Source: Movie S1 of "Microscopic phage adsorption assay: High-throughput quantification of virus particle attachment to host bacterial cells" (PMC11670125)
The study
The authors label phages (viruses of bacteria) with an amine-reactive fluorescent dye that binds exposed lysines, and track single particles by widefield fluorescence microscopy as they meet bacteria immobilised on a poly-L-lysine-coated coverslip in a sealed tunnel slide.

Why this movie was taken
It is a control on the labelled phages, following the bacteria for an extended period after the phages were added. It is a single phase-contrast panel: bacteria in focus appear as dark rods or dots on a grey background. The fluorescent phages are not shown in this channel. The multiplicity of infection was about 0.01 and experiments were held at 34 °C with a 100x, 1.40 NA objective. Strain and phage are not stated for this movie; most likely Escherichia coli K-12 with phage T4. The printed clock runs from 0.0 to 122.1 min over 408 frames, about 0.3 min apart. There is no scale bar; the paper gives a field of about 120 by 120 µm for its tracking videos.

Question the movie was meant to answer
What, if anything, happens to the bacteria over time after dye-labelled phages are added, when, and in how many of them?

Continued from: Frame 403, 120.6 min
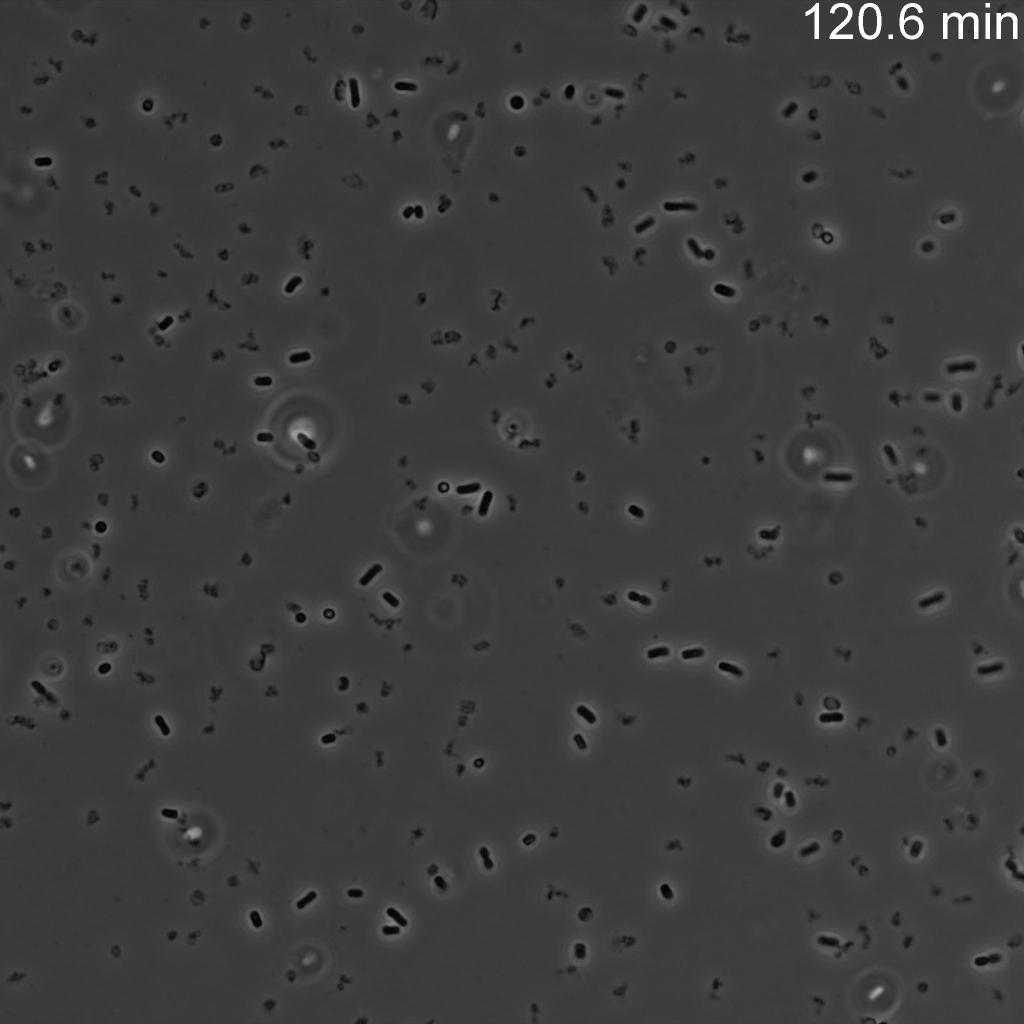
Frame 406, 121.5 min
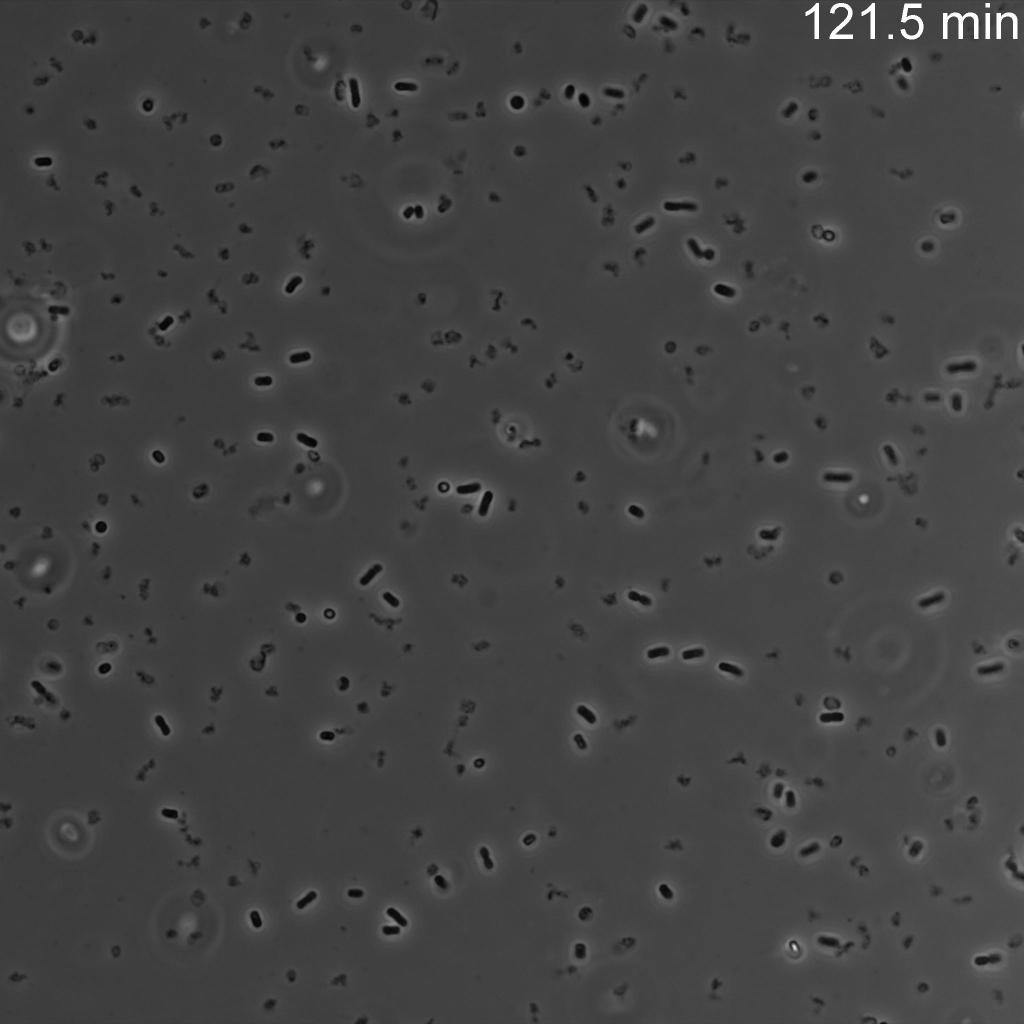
The attached bacteria get through this last minute without a clear new lysis, while intact cells are still arriving from the fluid. Between the rods at the upper centre, a blurred pale ring at 120.6 min becomes a dark rod by 121.2 min, so that cell has probably come down onto the glass, a case of a pale ring that was not a ghost. Dark rods also appear beside an existing rod at upper right and right of mid-field.

At the left edge, a rod that has held about the same spot since at least 111.6 min lifts out of focus at 120.6 min, then points in a different direction in each view from 120.9 to 121.5 min. It is probably tethered at one end and turned by Brownian motion or a flagellum.

These arrivals weaken my suggestion that the polylysine has lost its adhesiveness, although a pivoting cell is only partly bound. They also show that, two hours after phage addition, the suspended population still includes phase-dark, apparently intact cells. Established rods and older ghosts are essentially unchanged, as expected when losses are now sparse.

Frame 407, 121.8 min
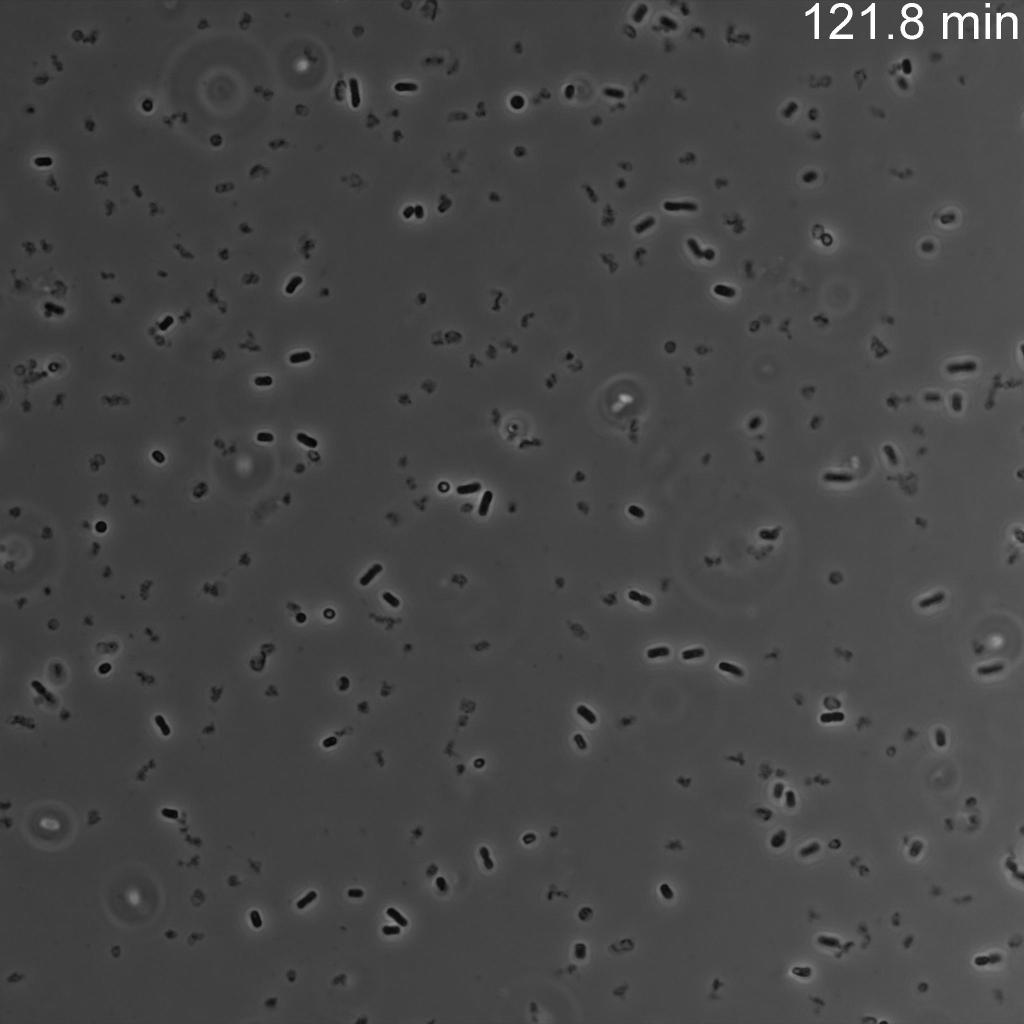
The bacteria near the glass are still attaching, lifting and pivoting, and no attached cell clearly lyses in these 18 seconds. The upper-centre rod I described as having landed is now a blurred pale ring again, so it was only briefly in contact and has probably lifted or tilted away. Near the lower right, the reverse happens: a bright-centred cell becomes a dark rod slightly displaced, which fits a cell coming down flat with its cytoplasm intact.

The left-edge rod again changes angle near one spot, and a short rod below and left of mid-field also turns slightly, so both are probably held at one point. Right of mid-field, one short rod vanishes as a similar one appears up and to its left, perhaps the same cell moving. Out-of-focus cells overhead shift too, driven by Brownian motion, flow or swimming.

Firmly bound rods, dark spheres and older remnants are unchanged, so this is attachment turnover and gives no new evidence about phage.

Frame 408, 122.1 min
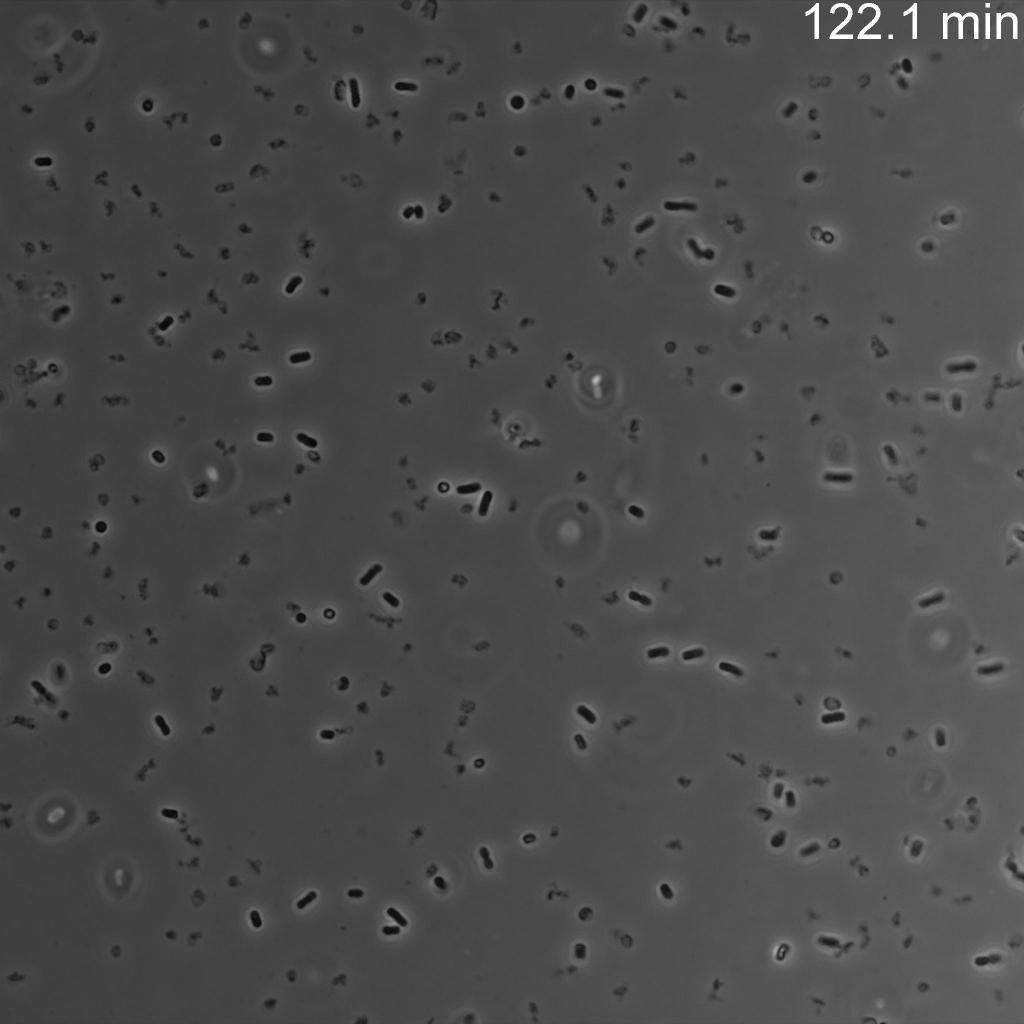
The bacteria finish with reversible contacts at the glass, and no attached cell clearly lyses in the last 18 seconds. The upper-centre pale ring is a dark, round body again, so that cell has returned to focus, probably upright. The lower-right cell I thought had come down flat is bright-centred again and displaced, so it had not settled. Right of mid-field, a dark short rod lies farther along the same up-and-left path, which supports one mobile cell skimming the surface. Several blurred cells also shift left, so weak flow may contribute, though others move differently and swimming remains possible. The left-edge rod and the short one below and left of mid-field keep pivoting.

Over two hours, roughly two hundred bacteria burst in place: some from the first minutes, most in a wave at about 22-42 min, and the rest sparsely afterwards, while dozens of rods stayed dark without growing. Detachment prevents an exact count, and this movie alone cannot show that the labelled phages caused the losses.

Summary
Polylysine holds the bacteria, probably *E. coli*, by their negatively charged envelopes. An intact cell is phase-dark because it retains dense cytoplasm; lysis leaves a pale ghost or fragments. Roughly 350-400 in-focus cells start near the glass. Many loose cells clear or settle by 2.4 min, and exchange with the fluid continues to the end.

Attached cells burst from the first minute: about 30 collapse in place by 8.4 min, each within about 18 s. Losses then slow, rise again from about 21 min and peak at 30-35 min, when close to nine cells burst per minute. By 42 min the wave has passed, and fewer than one cell per minute is lost from then on. Many cells become dark spheres for one or two frames before they burst, as expected when turgor acts on a weakened wall before the membranes open; a few stay round for much longer. Somewhat more than 100 in-focus cells remain dark at 50.7 min and roughly 70 at 122.1 min. Persistent rods do not visibly lengthen or divide.

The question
The movie answers this largely, except for cause. Roughly two hundred attached bacteria burst in place over two hours, more than half of them between 21 and 42 min. The best evidence is dark rods becoming residue between neighbouring views (for example at 5.7-6.0 and 22-42 min) or ghosts by way of a sphere (95.1-96.3 and 114.0-114.6 min). Other cells detach cleanly, so the count is approximate. Dozens stay intact.

Two groups of bursts about 28 min apart, at 0-8 min and around 33 min, would suit cells infected before the recording and then a second, larger round in their neighbours; T4 takes about 27 min in fast-growing hosts and up to about 80 min in slow ones (PMC5911998). Phages are invisible here, however, and even the early bursts exceed the few infections expected at an MOI of 0.01. Preserved infectivity after labelling is plausible but needs phage-free and unlabelled-phage controls to exclude stress from light, polylysine or the sealed slide.

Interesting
1. Lysis comes as a wave that ends, leaving about a third of the early attached cells. I am confident of the wave and unsure of its cause. Resistance, lysis inhibition, poor access to phage or low metabolism could spare the survivors, which do not visibly grow from 8.4 to 122.1 min. Fresh medium under flow, a growth reporter and re-challenge of survivors would test these.

2. Rods usually burst through a sphere within seconds to a minute, but one lower-left cell stays round and dark from about 12 to 75.6 min. I am confident of this. Phage-lambda infected cells lacking spanins also end as spheres held by the outer membrane (PMC10865782), so a stalled last step of phage lysis is possible, as is wall damage without phage. A wall stain, a membrane-permeability dye and a lysis-defective phage would separate the causes.

3. Touching cells have different fates: in the upper-left V-shaped pair, one becomes a ghost at 114.6 min while its partner stays dark at 122.1 min. I am confident of the difference. Chance adsorption, receptor variation, resistance or delayed lysis could explain it. Imaging the labelled phages alongside an infection reporter would test these.

